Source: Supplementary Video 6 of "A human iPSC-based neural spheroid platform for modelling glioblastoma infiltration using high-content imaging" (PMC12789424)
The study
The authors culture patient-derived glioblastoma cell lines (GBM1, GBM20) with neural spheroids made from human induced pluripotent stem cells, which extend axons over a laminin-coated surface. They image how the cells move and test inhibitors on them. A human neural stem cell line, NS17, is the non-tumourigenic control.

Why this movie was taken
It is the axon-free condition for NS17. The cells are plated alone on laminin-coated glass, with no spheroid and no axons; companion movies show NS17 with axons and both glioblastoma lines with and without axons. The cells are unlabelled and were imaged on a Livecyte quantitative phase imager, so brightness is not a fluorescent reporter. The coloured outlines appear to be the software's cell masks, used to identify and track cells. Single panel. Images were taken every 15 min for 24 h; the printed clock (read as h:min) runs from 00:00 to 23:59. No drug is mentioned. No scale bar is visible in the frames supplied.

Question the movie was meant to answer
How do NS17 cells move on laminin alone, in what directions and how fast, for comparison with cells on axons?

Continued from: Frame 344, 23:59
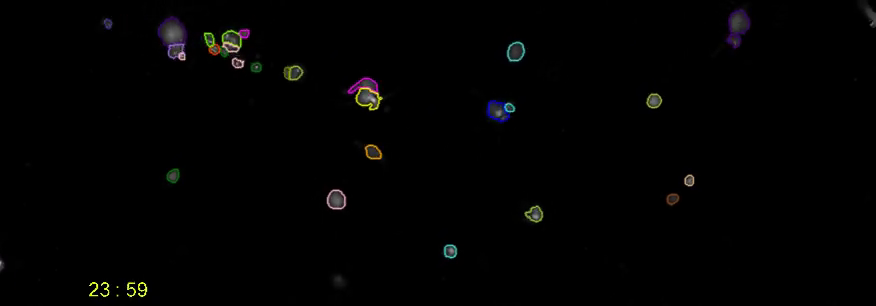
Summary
NS17 cells on laminin move by building a front without a built-in track. Actin-driven protrusion, integrin grip and myosin pulling are the probable machinery, though none was labelled. One cell moved fastest at the start, turned a right angle near 01:14 and left across the upper edge by 04:44. The angular cell became bipolar and left along that edge by 07:59. The main runner moved inward, met and passed the two-lobed object (08:59–09:29), then wavered. It ran away from that object from 13:44, was fastest after 15:44, continued at about half speed from 16:14, stalled only at 19:14–19:59 and left by 20:44. The bright thick cell crept with reversals, picked up the two-lobed object by 17:44 and abutted the spindle-like cell (19:14). Its dim neighbour wandered for 24 h but ended about one body width from its start. A later arrival migrated inward behind a long leading process from 19:14, with one pause, then slowed by 23:59. At least five compact cells or objects hardly moved all day. Fronts therefore formed, persisted for up to a few hours and failed, while thin processes lengthened, shortened or disappeared.

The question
Partly answered. Headings differed between cells and changed within cells: the fast mover, the angular cell and the runner took different routes (00:00, 01:59, 07:59, 16:14, 19:59), and no shared direction appeared. Movement was intermittent. The fastest sustained run covered about 2.5 body lengths per hour (fast mover, 00:00–00:59); the runner reached about two (15:14–16:14) and then about one, the bipolar cell about one (05:44), and many cells had almost no net displacement (compare 00:00 with 23:59). Without a scale bar, I cannot give µm/h. Few cells moved, exits shortened the fastest tracks, and split masks, fragments and probable drift after 22:59 would distort averages. Comparison with axons requires measuring the companion movies the same way.

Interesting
Flank-first migration: the runner advanced broadside with processes swept back from both ends (16:14, 20:44). A broad lamella may overcome drag from two anchors. I am confident of the geometry, but not of the mechanism. Live actin and paxillin imaging, with laser cutting of one process, would test it.

A nearly still cell with a roaming process: the spindle-like cell's short thin process lengthened as the runner passed (from 07:44), apparently joined it (12:29–15:14), then withdrew from its free end (16:29–19:59). It may have followed or been drawn out by the runner. I am fairly confident that it belongs to the spindle-like cell, less so of a true contact. Sparse membrane labels in two colours would test this.

Carried object: the two-lobed object passed from the runner's front to its rear around 09:29, lay still beside that process for eight hours, then travelled with the bright thick cell from 17:44. It could be a dying fragment bound to the cell surface, though a small crawling cell remains possible. I am moderately confident of attachment; uptake is not shown. Annexin V, a membrane dye and confocal imaging would distinguish these.

No clear division in 24 h, with many compact, immobile cells; one shrank and brightened abruptly at 06:59 and never divided. Sparse plating may favour quiescence, weak adhesion or poor health. I am fairly sure no tracked cell clearly divided, but the sample is small. EdU, a viability dye, and varied density or laminin dose would test this.

